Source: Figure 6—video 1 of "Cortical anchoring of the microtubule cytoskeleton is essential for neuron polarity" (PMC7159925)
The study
The authors use living C. elegans to ask how microtubules are organised in axons and dendrites, and what three genes, unc-33 (CRMP), unc-44 (Ankyrin) and unc-119, do in this.

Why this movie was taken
To view the microtubule cytoskeleton over time in the PVD, a sensory neuron with two branched dendrites and one axon, with and without each gene. The worms are L4 or young adults, anaesthetised for imaging. The marker is mKate2::MAPH-1, a red fluorescent microtubule-binding protein expressed in PVD, shown in greyscale. Four panels are stacked, top to bottom: the marker with no mutation listed (taken to be wild type), unc-33(mn407), unc-44(hrt2), unc-119(ed3). Each shows the region around the cell body. The paper says recordings were turned to put anterior left and ventral down; whether this applies to every panel is not certain. The printed clock (min:sec) runs from 00:00 to 05:00. No scale is given.

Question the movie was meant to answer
How are the labelled microtubules arranged in the cell body and neurites, do they move over five minutes, and does this differ between genotypes?

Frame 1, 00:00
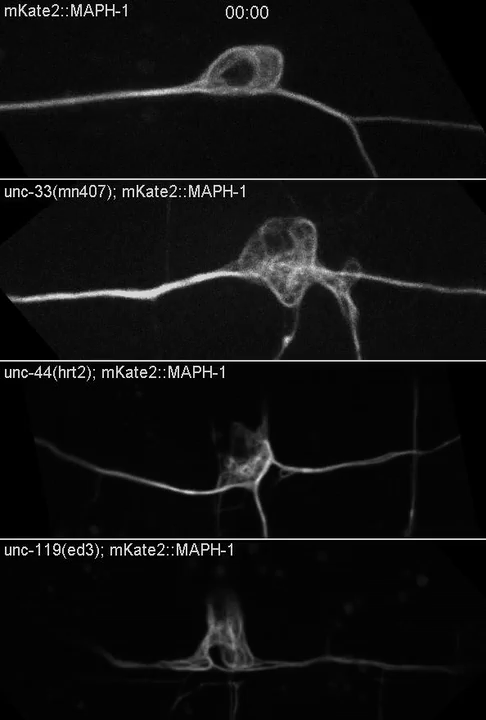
PVD is a sensory neuron whose cell body sends one dendrite forward, another backward and an axon toward the ventral nerve cord. Microtubules stiffen these neurites and serve as motor-protein tracks; in wild-type PVD, other work finds mostly minus-end-out microtubules in the anterior dendrite and plus-end-out ones in the axon. Their order must withstand motor forces that can slide whole filaments. UNC-44 (Ankyrin) belongs to a family that links membrane proteins to the spectrin cortex, and CRMPs such as UNC-33 bind tubulin, so together with UNC-119 they could plausibly hold microtubules in place. The movie tests whether the array stays put without each one.

MAPH-1 decorates the lattice, so it shows where polymer lies but not its polarity. In wild type, microtubules skirt the dark nucleus and run into a smooth anterior bundle; the posterior process splits into a dendrite and a ventral branch, probably the axon. The unc-33 soma is lobed and filled with a tangled mesh, with two ventrally directed processes. In unc-44, a bundle bends along the soma's edge beside a tangle, while unc-119 microtubules form loops and splayed strands extending away from the neurite axis. The mutant arrays are thus already disorganised, but one frame cannot show whether they move.

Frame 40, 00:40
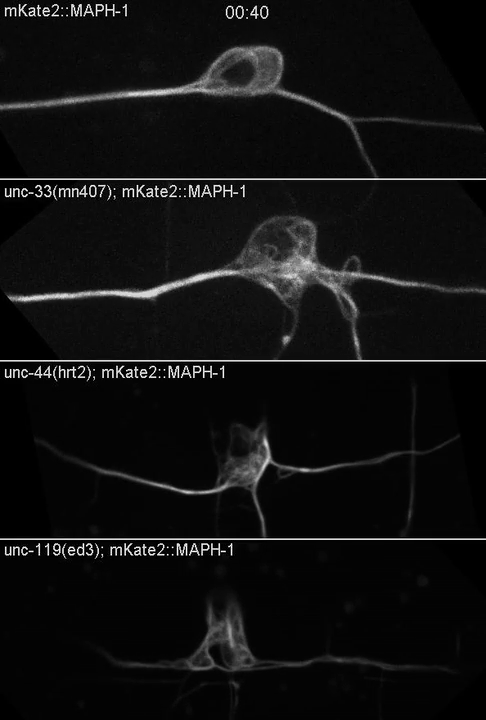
Without UNC-33, UNC-44 or UNC-119, the microtubules do not stay put: within 40 seconds the array inside each mutant soma rearranges, while the wild-type perinuclear ring and neurite bundles hold their pattern. In unc-33, the curved bundle lining the ventral lobe thins, polymer becomes concentrated near the centre of the soma, and a small curl appears beside the nuclear region. A loop also opens where the posterior ventral process begins. The unc-44 tangle reshuffles beside its bent bundle, and unc-119 strands regroup into a brighter central bundle.

The neurite paths barely shift, and a bright spot in an unc-33 ventral process stays in place, so body movement cannot explain this, although slight focus changes could alter some strands. Curls and loops suggest filaments buckling under load, probably as motors push poorly anchored microtubules; growth and shrinkage could contribute. Along the straight neurites, a uniformly labelled bundle could slide without any visible change, so their steady outline does not prove they are immobile.

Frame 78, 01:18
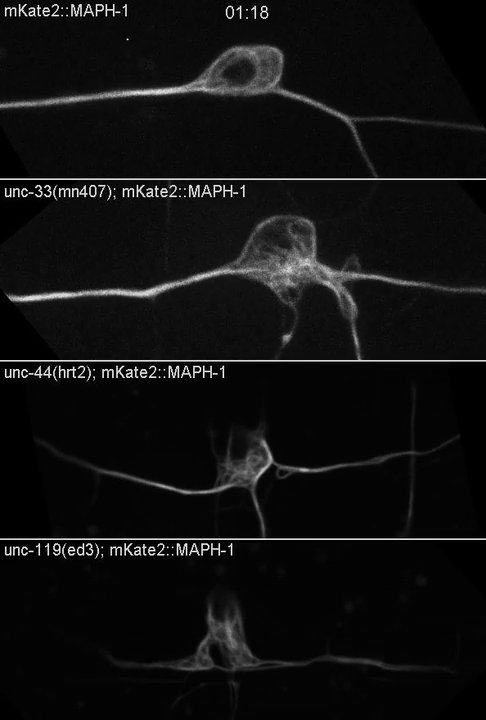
The mutant somas keep remodelling instead of settling into a new arrangement, so the loss of UNC-33, UNC-44 or UNC-119 leaves their microtubules under continuing force. Wild-type PVD keeps the same perinuclear ring and branch pattern.

In unc-33, the small curl beside the nuclear region gives way within about 15 seconds to small rings below the nucleus, which are lost by 01:18 as polymer fans out in strands toward the nucleus. Filaments in the ventral pocket round up into a loop at about 00:50, collapse by 01:00 and begin to curl again in the last few seconds. The loop at the base of the posterior ventral process narrows near 01:04 and has reopened by 01:18. In unc-44, the arch of filaments at the dorsal side of the soma gives way to separate strands, while a ring-like coil forms inside the bent bundle. The hooked filament beside the start of the posterior neurite closes into a larger, rounder loop, as expected if a microtubule bows when pushed lengthwise. The central bundle in unc-119 shortens as its lower part frays into mesh.

Loops that form and then relax or tighten fit motor-driven sliding and bending better than steady growth alone, though neither motors nor filament ends are labelled.

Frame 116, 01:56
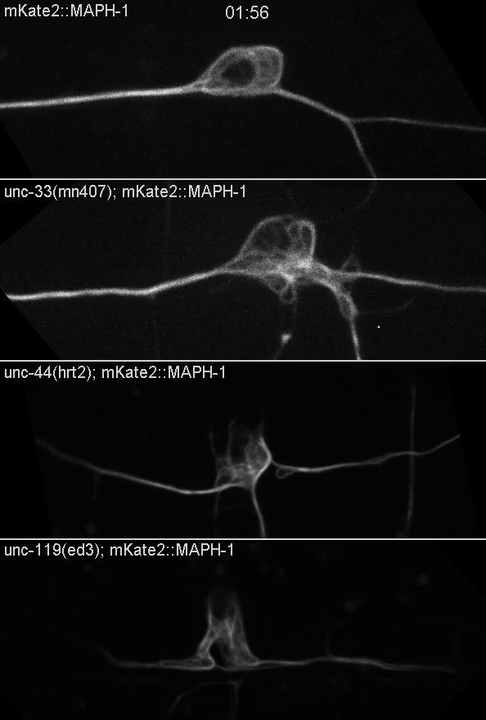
Unanchored microtubules in the mutant somas go on being bent and bundled, and the unc-33 cell now shows this most clearly. Filaments in its ventral pocket close into a ring within about four seconds, blur by 01:26, form a clear ring again near 01:38, blur once more, and from 01:46 lie as two adjacent loops that tighten by 01:56. Meanwhile, the loop beside the nuclear region lengthens along the posterior edge of the soma. The polymer seems to be re-sorted rather than lost: strands coalesce while the mesh around them clears, as expected if motors or crosslinkers pull neighbouring filaments together, though filaments moving through focus could account for some of the flicker and length changes could contribute.

In unc-119, strands draw into two splayed bundles beside the dark gap present since 00:00. The anterior one again hooks sharply where it meets the neurite, as it did at the start, so this bend recurs at one site. In unc-44, the coil inside the bent bundle persists, and the loop beside the posterior neurite stays in place while the rest of the soma tangle reshuffles, so some bends outlast others. Wild-type PVD remains essentially unchanged, consistent with its array being restrained against such forces.

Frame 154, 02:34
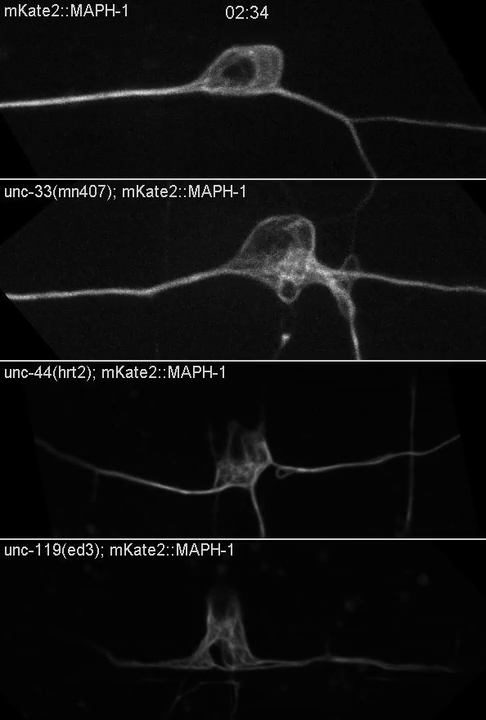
Bundling in the mutant somas turns out to be reversible, so their microtubules are cycling between bundled and dispersed states rather than moving toward a stable array. In unc-33, the paired loops at the base of the ventral process persist for about 12 seconds, merge into one faint loop, then give way by 02:24 to a pointed, straighter strand. Within the last few seconds a compact ring appears at the same place. Microtubules are stiff, so such tight curvature probably needs sustained force, from motors or from confinement against the membrane; a coil rotating into focus could exaggerate the speed. The elongated loop beside the unc-33 nuclear region also disperses, while a dense mesh builds up below it.

In unc-44, the coil inside the bent bundle is gone by about 02:26, leaving tall dorsal strands, and the lower part of the bundle along the posterior soma edge loosens into mesh, dimming by about a third relative to the posterior neurite. The loop beside that neurite persists, perhaps because it is trapped there. In unc-119, the sharp hook relaxes and the anterior bundle splays into finer strands. Wild-type PVD keeps its perinuclear ring.

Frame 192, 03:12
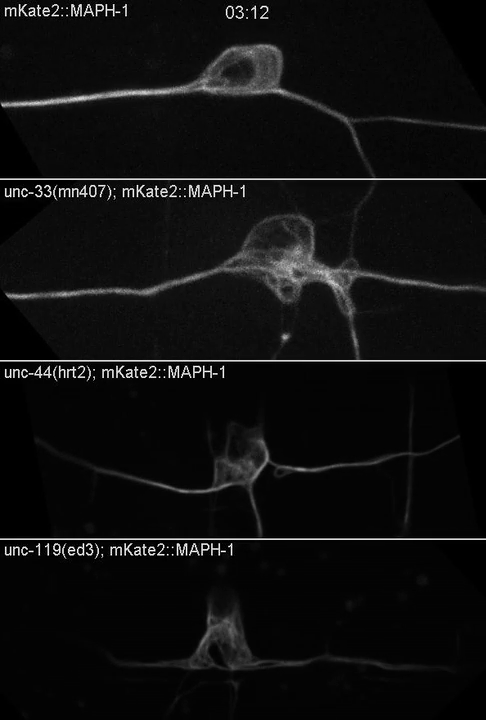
The mutant somas keep rebuilding similar bends in the same places, which suggests that force or confinement recurs at particular sites. In unc-33, the compact ring at the base of the ventral process loosens within about 12 seconds into a fainter, wider loop, then draws back into a thick-walled ring by 03:12. The pocket where the soma narrows into this process probably traps pushed filaments and curls them, although a coil drifting through focus could look similar. The bundle from the unc-33 anterior neurite now continues as a distinct strand across the soma, while the posterior edge of the nuclear region thins to finer filaments.

In unc-44, the bundle bent along the posterior soma edge re-forms in part after loosening, which supports reversible bundling. The dorsal strands join into a narrow arch near 02:44 and spread apart again by 03:12, while the loop beside the posterior neurite still persists. In unc-119, the anterior base briefly curls again near 03:00, then filaments regroup along the anterior soma edge. Wild-type PVD holds its pattern.

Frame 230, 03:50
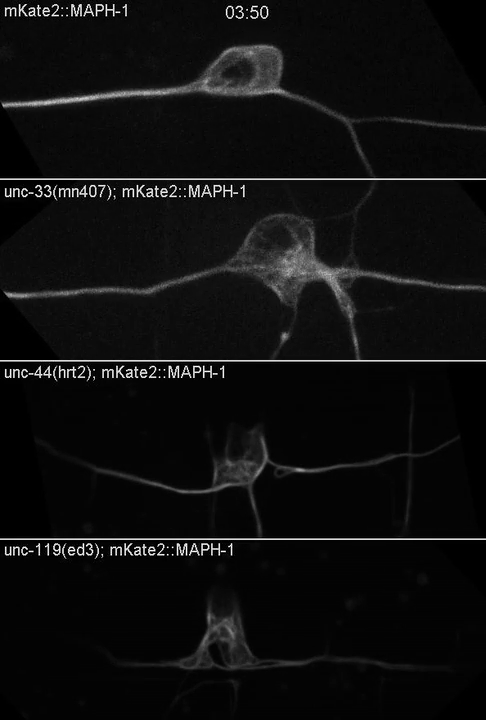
Microtubules in the unc-33 soma relax from a tight curl back into dispersed mesh, so the ring at the base of the ventral process was another transient bend. It is still a clear ring about six seconds after 03:12, narrows to a pointed loop by 03:24, shrinks to a smaller ring around 03:30 to 03:36 and is lost by about 03:42. By 03:50 a diffuse mesh fills that pocket. In the posterior ventral process, filaments run as separate side-by-side strands until about 03:40 and then close into a thick bundle, suggesting that neighbouring microtubules still associate without UNC-33 but are not held in place.

Fine unc-33 branches become clearer late in the interval, so a focal shift probably contributes to the final blur; the ring began collapsing earlier.

In unc-119, the anterior filaments gather into sharper, crossing bundles around a persistent gap. In unc-44, the re-formed posterior bundle holds while the mesh beside it reshuffles, and the loop beside the posterior neurite persists, consistent with local trapping. Wild-type PVD retains its perinuclear ring.

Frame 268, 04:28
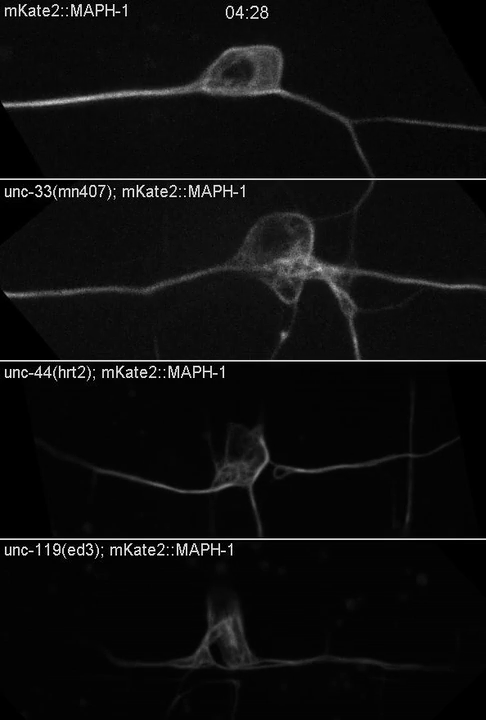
The ventral pocket of the unc-33 soma curls its microtubules yet again, so the dispersal at 03:50 was a pause in remodelling rather than a settled state. A curved bundle reappears along the pocket's wall within about six seconds and sharpens by 04:02. It blurs into mesh around 04:08, opens into a rounded loop by 04:16 and is a clear ring at 04:28. This recurrence strengthens the case for local confinement, probably with motors supplying the load, although filaments moving through focus could account for some of the flicker. Meanwhile, the central mesh draws into strands crossing the soma beneath the nucleus, and the thick bundle in the posterior ventral process separates around a small loop.

In unc-44, the lower part of the posterior soma bundle dims around 04:00 to 04:12 and recovers by 04:24, and the loop beside the posterior neurite opens wider while staying at its site, so even this trapped bend is still under changing force. In unc-119, the crossing bundles give way to a smoother anterior arch and a more parallel posterior array, with the gap between them persisting. Wild-type PVD keeps its perinuclear ring.

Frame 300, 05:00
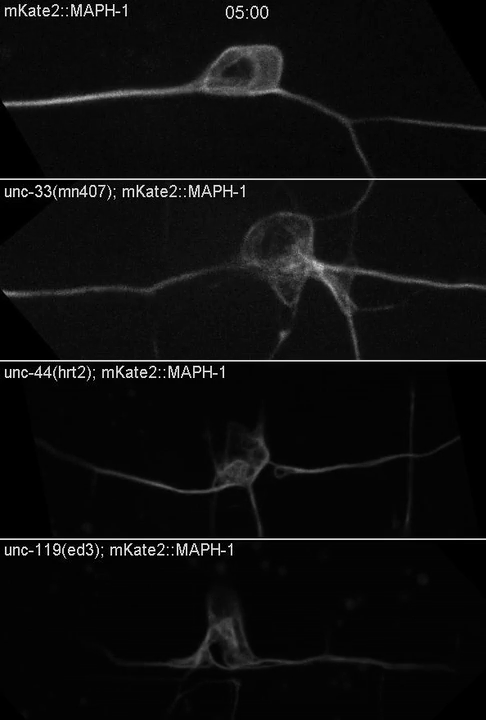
The unanchored arrays are still remodelling when the recording ends, so none of the three mutants settles within five minutes. In unc-33, the curl in the ventral pocket stays distinct to about 04:46 while changing size, narrows to a point near 04:48, rounds up again by 04:56 and ends as a pointed mesh, repeating the bend-and-relax cycle. The small loop in the posterior ventral process closes by 04:44, and its filaments run as a straighter bundle into a bright convergence with the posterior neurite, probably because motors or crosslinkers draw them together, though a focal shift could contribute.

In unc-44, the posterior soma bundle fades late while the ventral tangle rounds into a compact mesh; the trapped loop shrinks but stays at its site. In unc-119, the lower posterior filaments curl into mesh while the upper strands stay parallel, and a bundle thickens at the anterior base beside the persistent gap.

Wild-type PVD keeps its array throughout, supporting a role for all three proteins in restraining microtubules. One cell per genotype and an unpolarised marker leave the force generator and sliding direction unresolved.

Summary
PVD microtubules serve as motor tracks, so they must resist the forces that motors exert on them. In wild type they skirt the nucleus and enter smooth neurite bundles, a pattern that holds from 00:00 to 05:00. Without UNC-33, UNC-44 or UNC-119, the soma array is disorganised from the start and keeps rearranging.

In unc-33, filaments at the base of the ventral process curl into rings at about 01:20 and 01:38, lie as two loops at 01:56, straighten by 02:28, form a compact ring at 02:34, disperse by 03:50, curl again by 04:28 and end as a pointed mesh. In unc-44, a coil inside the soma bundle forms by 01:18 and is gone by 02:34, the posterior soma bundle loosens by 02:36 and partly re-forms, and a filament looped beside the posterior neurite at 00:00 stays there to 05:00. In unc-119, bundles splay, cross and regroup around a lasting gap.

Such reversible bending fits motors pushing poorly anchored filaments, probably because the three proteins normally help hold them to the cortex, as later work on PVD also proposes (PMC7904166). Neither motors nor cortex are labelled, and filament growth or focus changes could contribute.

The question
The movie answers this partly. Arrangement and soma movement are clear: wild-type microtubules keep a perinuclear ring and smooth bundles at 00:00, 02:34 and 05:00, whereas all three mutants hold tangled, looped arrays that change between frames. Over 40 seconds the fine pattern of the wild-type soma stays almost the same (correlation 0.96), but it falls to about 0.6 in the unc-33 soma, 0.5 in the unc-44 tangle and 0.7 to 0.8 in unc-119. unc-33 shows this best by eye (01:18, 02:34, 03:50), then unc-44 (00:00 against 01:18 and 02:34); unc-119 changes more modestly (02:34 against 03:50).

Sliding along straight neurites stays unresolved here, because a uniformly labelled bundle can move without visible change. In a companion movie of the same study, a photoactivated tubulin patch stays put in the wild-type neurite, but labelled tubulin moves toward the soma within tens of seconds in all three mutants. This movie also cannot show polarity, which force acts, or how typical each single cell is, and focus drift adds uncertainty in unc-33.

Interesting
1. The unc-33 ventral pocket repeatedly curls microtubules (01:20, 01:38, 02:34, 03:14, 04:28). Filaments may be pushed into a narrow exit and buckle there. I am confident of the recurrence, moderately of confinement. Kinesin-1 is a good candidate for the push: in another companion movie, a tubulin patch stays in place in an unc-33 neurite that also carries a kinesin-1 (unc-116) mutation, but still moves with an unc-104 mutation. Fast z-stacks of the soma with a membrane marker in the kinesin-1 double mutant would test it.

2. The unc-44 loop beside the posterior neurite stays at one site from 00:00 to 05:00 while closing, widening and shrinking. The unc-33 cell has a similar arch dorsal to its posterior neurite for most of the movie. Some attachment or trapping may therefore survive without these proteins. I am confident both persist, unsure why. Photoconverting a loop would show whether its filaments stay or are replaced; a membrane marker would show whether it fills a swelling or a branch.

3. The unc-33 anterior bundle dims to roughly a quarter of its starting signal, mostly after 01:40, while the posterior neurite of the same cell keeps about nine tenths. Bleaching alone should not spare the posterior neurite, and the anterior bundle does not broaden, so microtubules may be leaving the anterior dendrite, the direction seen in the companion movie. Focal drift remains possible, because wild-type neurites also change brightness without broadening. My confidence is low. Photoconverted tubulin and summed z-stacks would separate these.

